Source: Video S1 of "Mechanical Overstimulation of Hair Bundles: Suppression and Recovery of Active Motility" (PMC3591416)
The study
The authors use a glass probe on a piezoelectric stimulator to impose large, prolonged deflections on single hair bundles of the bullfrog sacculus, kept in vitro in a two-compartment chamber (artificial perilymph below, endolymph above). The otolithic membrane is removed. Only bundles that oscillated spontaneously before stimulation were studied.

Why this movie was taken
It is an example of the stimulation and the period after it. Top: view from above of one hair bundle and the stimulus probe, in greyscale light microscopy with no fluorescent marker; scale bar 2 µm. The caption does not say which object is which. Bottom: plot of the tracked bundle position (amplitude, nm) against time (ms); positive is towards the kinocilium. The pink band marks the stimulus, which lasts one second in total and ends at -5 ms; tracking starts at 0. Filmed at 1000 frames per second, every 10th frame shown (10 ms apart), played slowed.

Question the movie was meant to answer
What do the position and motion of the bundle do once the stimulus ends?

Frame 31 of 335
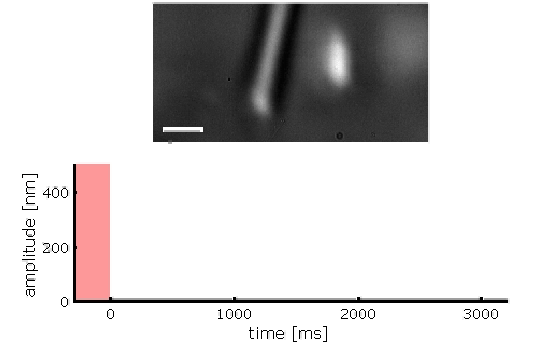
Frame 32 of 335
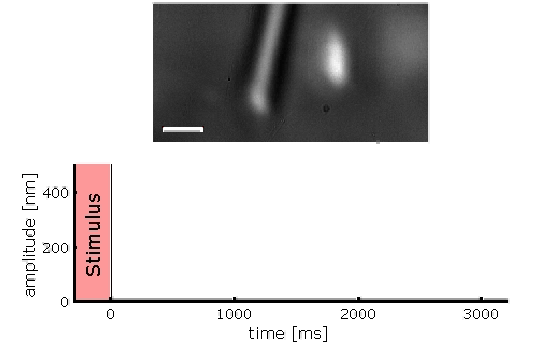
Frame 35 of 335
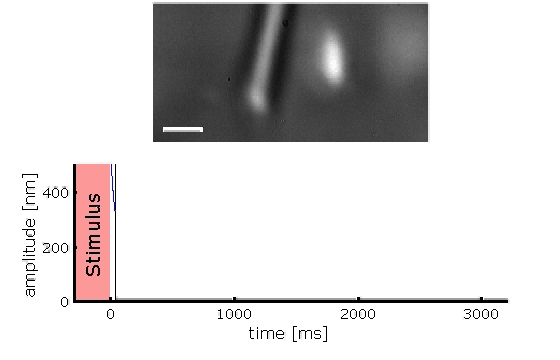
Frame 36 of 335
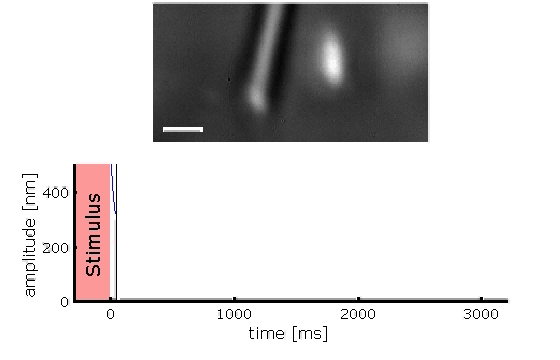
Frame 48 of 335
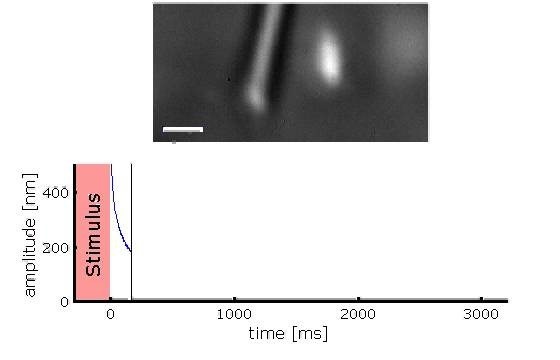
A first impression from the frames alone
The bundle is quiet for about 0.4 s after overstimulation, and its activity restarts while it is still about 105-120 nm off zero. Seen: the trace declines smoothly from off-scale to about 120 nm by 350 ms with no jump. A 20-25 nm spike appears near 430 ms. Known: the bundle oscillated before the stimulus, and typical periods would have fitted several cycles into this gap. Inference: the internal operating point (tip-link tension, Ca2+ or motor position) was pushed out of the oscillatory range and then returned. The movie cannot tell whether activity restarts at a critical position or after a critical time, and this is the most useful question left open.

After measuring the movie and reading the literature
Overpushed hair bundle pauses, then twitches again
After a one-second hard push, one frog hair bundle crept back without detectable twitches for about 0.4 seconds and then began twitching before it had fully returned, which is the effect the source paper was written to report.

First, the limits. This is one bundle and one release, with no frames before the stimulus, so the pause cannot be compared with the bundle's own earlier rhythm, and its cause cannot be tested.

A frog saccular hair bundle normally twitches on its own. Here it is pushed for one second, released, and creeps back. The first reader's pause is real. The plotted curve contains no event between 60 and 420 ms at any threshold from 12 to 30 nm, and the first comes at 428 ms. Tracking the bundle's pixels gives the same answer, with a first excursion at 420 ms. The steep decay is not hiding ordinary twitches: added 20 nm spikes were recovered in 26 of 28 positions and 25 nm spikes in 28 of 28. None of the 26 later intervals is as long.

Some measurements limit this. With a 25 nm criterion the onset moves to 590 ms; wobbles of 8-11 nm occur at 291-371 ms; 10 nm spikes were recovered only 7 times in 28; and the first 40-60 ms are blind. 'Quiet' therefore means no event above about 15 nm.

The stated distance needs correcting. The trace ends near 66 nm, not zero. Measured from the late floor, the bundle is 39 nm (plot) or 46 nm (pixels) away when activity restarts, not 105-120 nm.

A shifted and recovering internal operating point is a fair inference but untested here. The claim that position versus time is the main open question holds for the movie, not for the paper, which defines and plots both quantities. Quiet time lengthens with stimulus duration in 20 cells, shows no systematic dependence on amplitude in five, and shortens in low calcium in five of six, the sixth going the other way. A pump blocker delays onset, though rundown complicates it. Six marked brief pulses leave oscillation running, which argues against a probe or fluid effect. The authors conclude that offset and calcium act together. This movie's values sit inside the plotted one-second ranges, quiet time at the high end.

A 2022 paper repeats the pause in the same preparation and shows that efferent stimulation often removes it while initial offsets stay comparable, against a simple position threshold.

My own extra idea, that event tops stay level while the floor falls, failed its test. Nothing new remains: the observation is true and is the source's headline result.

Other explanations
1. Chance long gap in an irregular oscillator. Test needed: a pre-stimulus record, unavailable. Against: 0 of 26 later intervals reach 428 ms, and Tq follows duration in the paper. For: one release only; the entry rule was merely above 4 Hz, so 'several cycles' is not guaranteed; late traces in Figs 5A and S2 also show long pauses. About 0.04.

2. Oscillation hidden by the steep decay. Tested by injection: 26/28 recovered at 20 nm, 28/28 at 25 nm, 0 real events. For: 10 nm spikes recovered only 7/28; 8-11 nm wobbles at 291-371 ms; first 40-60 ms blind. Full-size hidden oscillation 0.02; small sub-threshold activity 0.2.

3. Fixed critical position. Cannot be tested with 1 release. Against: Xq varies with stimulus duration (Fig 6); the Discussion says offset alone does not explain the data; PMC9275149 shows example cells oscillating despite large offsets during efferent stimulation. As sole cause 0.05.

4. Fixed critical time. Against: Tq varies with duration and Ca2+. 0.03.

5. Adhesion, hydrodynamics or piezo creep. Against: probe well separated; Fig S1 shows oscillation continuing after each of 6 marked 5 ms pulses in one bundle, without a long pause. 0.02.

6. Tip-link breakage and repair. Not tested; events returning within half a second argue against it by inference. 0.02.

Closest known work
PMC3591416 (source, opened): the same clip, effect and definitions, plus the duration, amplitude and Ca2+ experiments the first reader proposed. The only proposed test not described there is holding a bundle at a chosen offset after release.

PMC9275149 (eNeuro 2022, passages opened): nearest separate paper. Same preparation and same Tq measure: longer overstimulation gives longer quiescence and smaller initial amplitudes; efferent stimulation often removes the quiescence while initial offsets stay comparable. Differs in the efferent manipulation.

PMC7720144 (abstract opening only, not opened): tip-link recovery. PMC11494480 (abstract only, not opened): feedback model.

Nothing is left as new.

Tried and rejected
Level event tops while the floor falls (my first-draft novel case): rejected, tops decline overall, rho -0.54 (n=26) and -0.88 (n=20), and the early window has only 4-8 events. Hidden oscillations of 20 nm or more: none found with a test that sees 26/28. Offset of 105-120 nm from rest: rejected, about 39-46 nm above the late floor. Pre-stimulus baseline and second movie: do not exist. Probe y centroid change of about 4 px: not used, since it comes from thresholding inside a crop. My first draft said S1 and S2 were unavailable; that was wrong, both opened.

